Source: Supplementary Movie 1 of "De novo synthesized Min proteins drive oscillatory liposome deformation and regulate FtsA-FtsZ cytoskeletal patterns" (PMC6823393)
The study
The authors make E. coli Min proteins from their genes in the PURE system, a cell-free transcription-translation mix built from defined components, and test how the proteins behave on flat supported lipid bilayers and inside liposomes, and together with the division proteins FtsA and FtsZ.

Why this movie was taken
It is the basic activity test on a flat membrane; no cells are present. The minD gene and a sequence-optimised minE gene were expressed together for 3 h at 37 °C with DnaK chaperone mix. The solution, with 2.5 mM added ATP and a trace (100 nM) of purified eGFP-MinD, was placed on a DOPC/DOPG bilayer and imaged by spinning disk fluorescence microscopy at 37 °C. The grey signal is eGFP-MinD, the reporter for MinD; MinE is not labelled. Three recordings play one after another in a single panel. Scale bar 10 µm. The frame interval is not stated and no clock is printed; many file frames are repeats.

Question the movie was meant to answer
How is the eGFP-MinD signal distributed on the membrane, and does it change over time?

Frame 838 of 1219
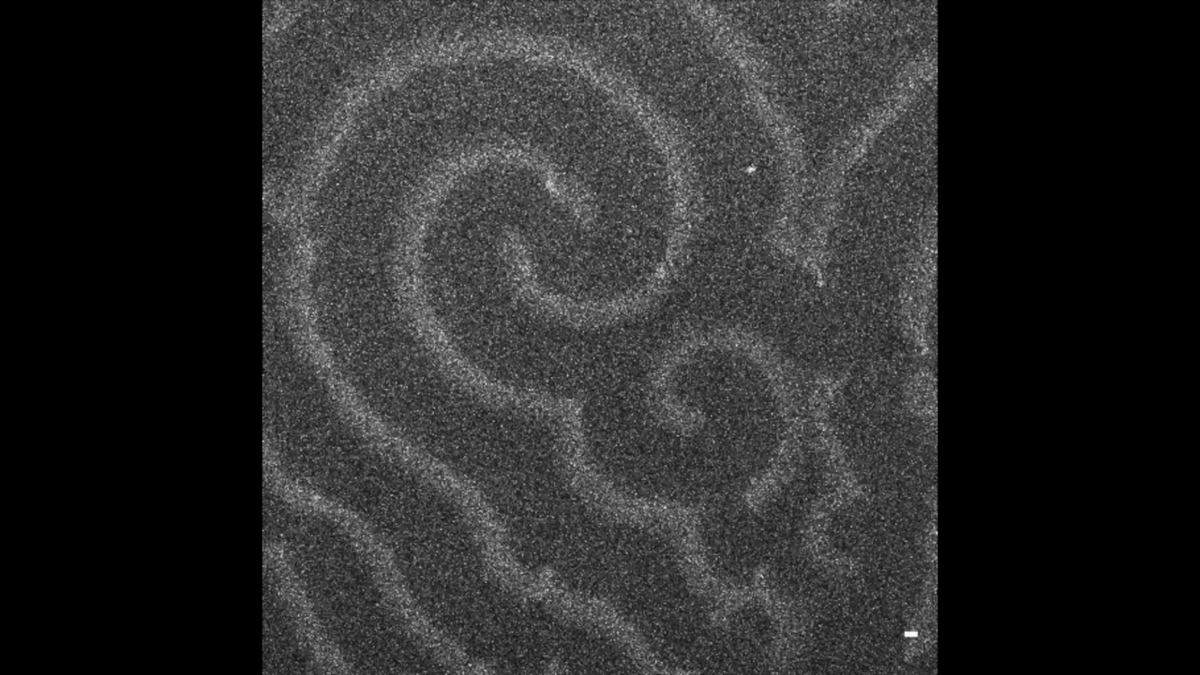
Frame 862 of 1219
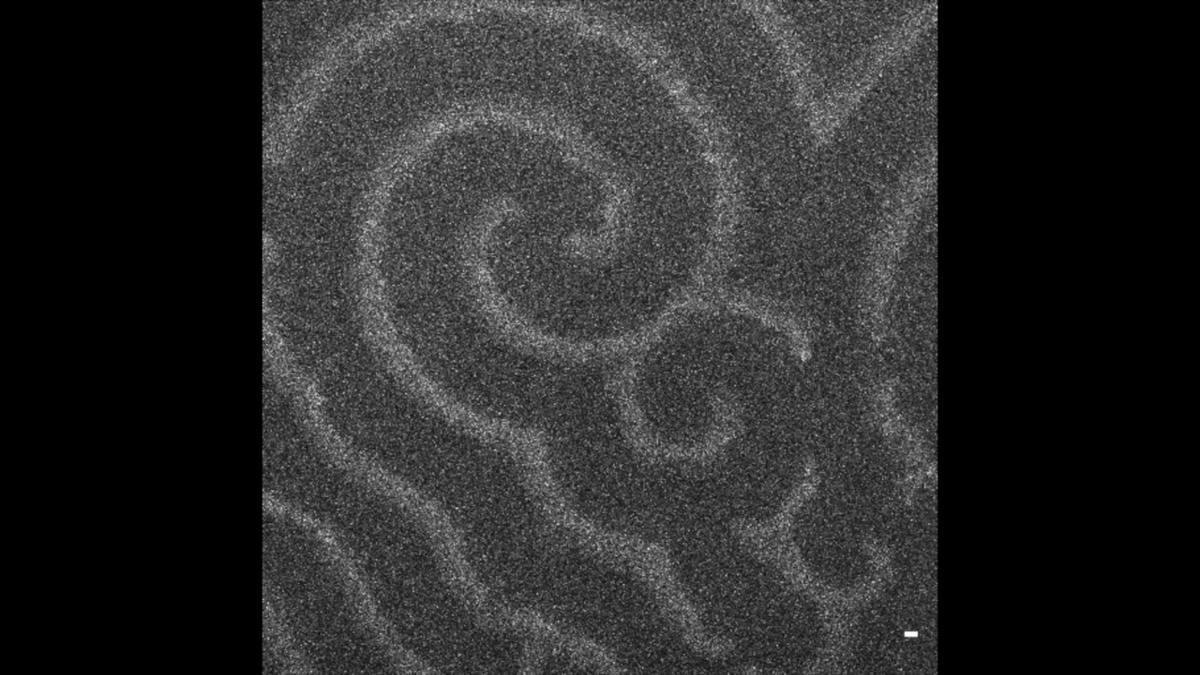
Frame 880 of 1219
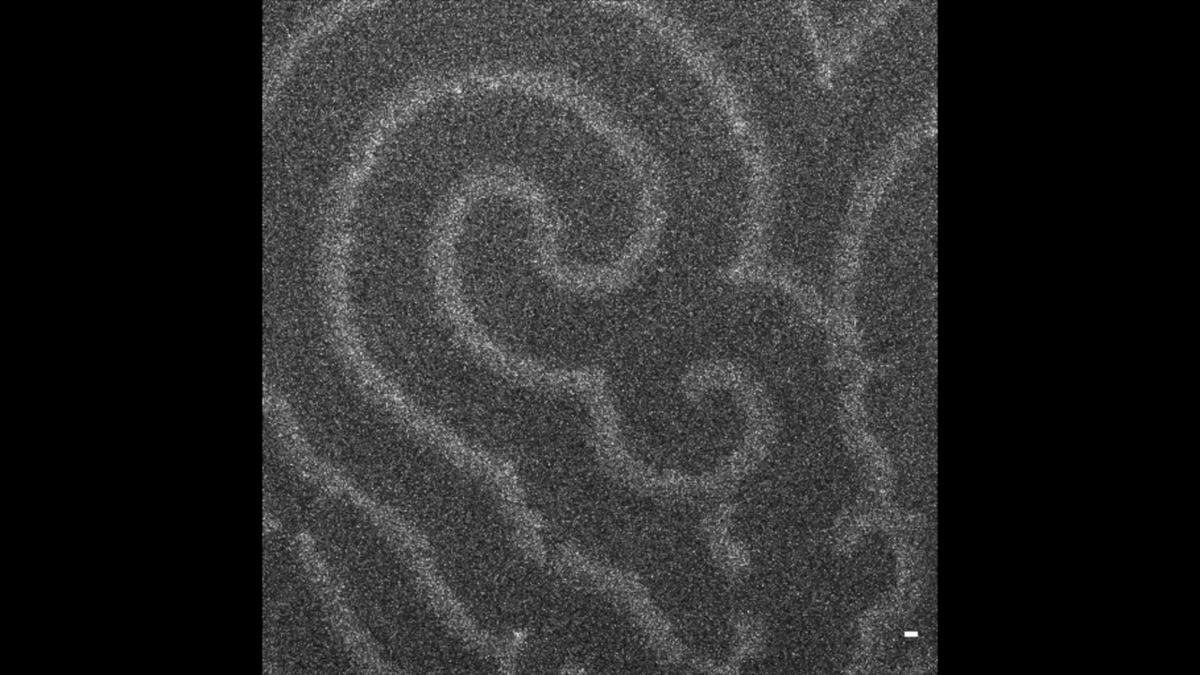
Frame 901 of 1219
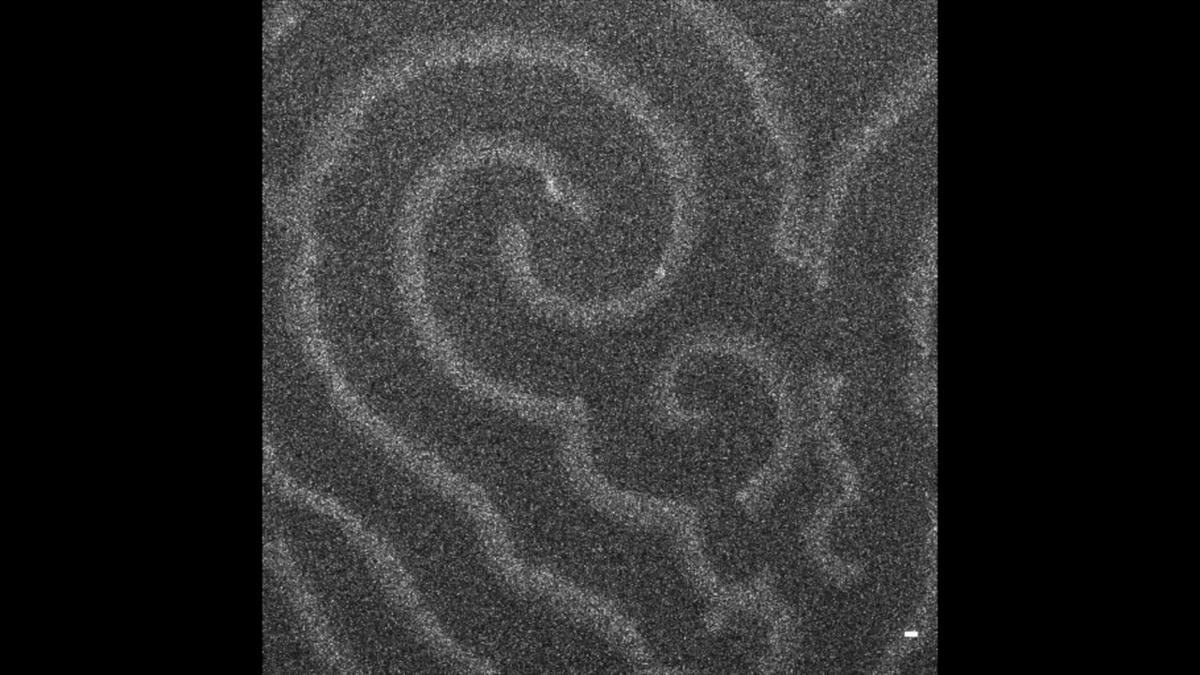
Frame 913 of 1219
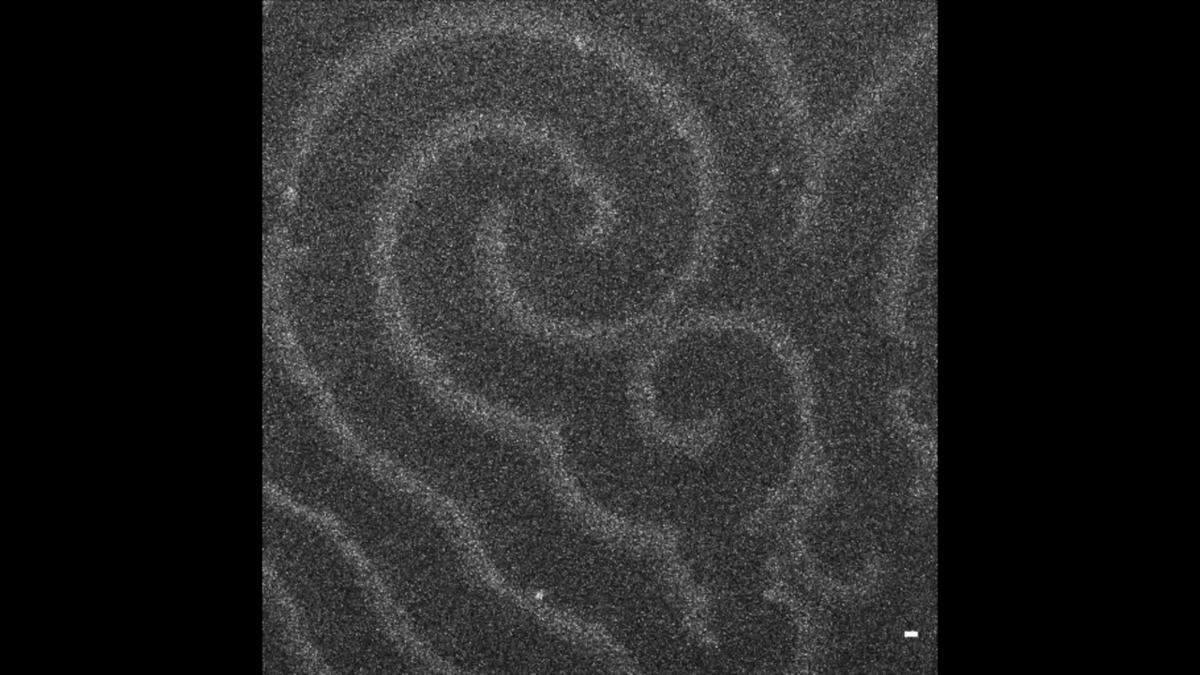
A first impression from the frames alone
A two-armed MinD spiral appears to be unbinding: one tip stays fixed while the other drifts away. Seen: the two tip sites separate from about 40 to 62 µm over roughly six waves. The right-hand site stays put and the other moves away from the small core. The far-field pace (about 61 file frames per wave) and band contrast hold. The second recording's two tips stay 25-30 µm apart over about eight waves, so two-armed cores can be either stable or separating. Established: same-sense tips in excitable media form a multi-armed spiral only while close together compared with the wavelength. Inference: the core is splitting into two single spirals, with one tip possibly pinned by a bilayer irregularity. The drift could instead be a slow meander that reverses. The background mentions neither behaviour.

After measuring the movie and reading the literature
One of two paired MinD spiral tips drifts
In one of two recorded pairs of bacterial Min spiral tips that turn the same way, the tips moved apart over about six waves because one circled slowly outward while the other stayed put, yet they ended less than one wavelength apart, and the cause is untested.

What could not be tested comes first: the movie holds two same-handed pairs, about six waves of the one that separates, and no image of the lipid. Whether the tips ever become independent, and why one moves, is untested.

MinD and MinE made in a test tube form travelling bands on a flat membrane. In the third recording two bands curl into one core with two tips that turn the same way. The first reader saw one tip stay and the other leave.

That is real, in 1 of 2 pairs. I removed repeated frames and tracked the points where the phase of the oscillation is undefined, which mark the tips. Both have the same sign. Their distance grows from 0.50 to 0.79 of a wavelength; one tip moves 79 pixels, the other 5. Six filter settings agree, phase-matched frames show it by eye, and synthetic tips are read correctly. A short-window method is erratic in the first waves and agrees only later. Seven other tips in the field hardly move, so the view did not shift. The brightness step at frame 913 carries no jump in the pattern. The second recording's pair holds at 0.42 to 0.44 wavelength.

Three parts of the description need changing. The moving tip mostly circles its partner: 79 pixels of sideways path against 33 outward. The tips end closer than one wavelength, the distance below which multi-armed spirals are said to form, so splitting is not shown. And the movie's scale bar disagrees with Fig. 2b by about 1.8-fold, so wavelength units are safer than micrometres.

Drifting tips are common here: 7 of 18 tracked singularities move 24 to 81 pixels, of both signs, and 6 of these lie outside the two cores. Ordinary slow drift in an uneven medium is the simplest reading, though this tip travels furthest. Pinning of its partner is plausible, since some still tips sit on large permanent dark patches. But the spot under the fixed tip is no darker than the moving tip's own core. In the stable pair one tip lies on a permanent dark line, so the pairs are not like for like.

The paper names the double spiral, but nothing I read in it describes tip motion. Four other movies show no comparable core in sampled frames. Proximity-dependent multi-armed spirals and splitting two-tip cores are known. What is new is one measured Min example.

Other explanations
(1) Mutual repulsion or true unbinding of a two-armed core (about 20%). For: averaged separation rises almost without reversal, and this pair starts wider (0.50 wavelength) than the stable pair (0.42). Against: most of the motion is tangential; only one tip moves; separation never reaches one wavelength; 1 of 2 pairs.
(2) The fixed tip is pinned by a bilayer defect (about 35%; compatible with either account, so not part of the same sum). For: some immobile singularities in the same field sit on large permanent dark patches about 7 to 9 SD below background, e.g. near (640,368) and (554,348). Against: the dark spot under the fixed tip (-3.5 SD) is no darker than the moving tip's own core when followed (68.8 against 68.1 grey levels at the centre), so it may be only the ordinary dark core. In the second recording one tip of the stable pair lies on a permanent dark line, which may be what holds it.
(3) Long-period meander that would reverse (about 15%). For: only about 6 turns are recorded, and the path is curved. Against: no reversal seen.
(4) Stage drift, splice or tracking bias (under 3%): against it are checks.

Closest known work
Nearest opened: PMC3732196. It states, citing Vasiev et al. 1997 (not opened), that multi-armed spirals form only when same-handed tips are less than a wavelength apart; in its neuron model, spirals with three or more arms are transient while two-armed ones can be stable. Same: proximity rule and transience. Differs: model, not Min proteins.
PMC7210287 (opened): in chemical micro-oscillator simulations a core fragment with two tips and charge +2 quickly splits into two charge +1 spirals. Same: a two-tip core separating. Differs: delay-coupled oscillators with large cores.
PMC5217063 (opened): reviews Min spirals and waves from counter-rotating spirals on flat membranes. Differs: no same-handed tip separation in the passages read.
PMC6117030 (opened): Min model with spirals. Differs: no two-armed core or drift in the passages read.
PMC5473585 (opened): Min spirals on flat bilayers. Differs: tip motion not treated in the passages read.
PMC9411171, PMC4764807 (abstract openings only): spirals with obstacles and pinning in other media.
Left as new: one tracked Min example of a same-handed pair widening from 0.50 to 0.79 wavelength, beside one that does not.

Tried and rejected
Stage drift (0.1 px after frame 913; 7 still singularities over the recording) and a motion jump at the brightness step: rejected. Smoothing-dependent tracking: rejected for period-scale averaging; the short-window method remains noisy early. Dark spot at the fixed tip as proof of a bilayer defect: rejected, since the moving core is equally dark. Local-period comparison: 12.1 unique frames beside the moving tip against 12.8-13.2 elsewhere. This could suggest two unequal rotors, but a moving source also shifts the local period (inference), so it is not used either way. Same-handed pairs in Movies 2, 3, 10 and 11: none seen in sampled frames.

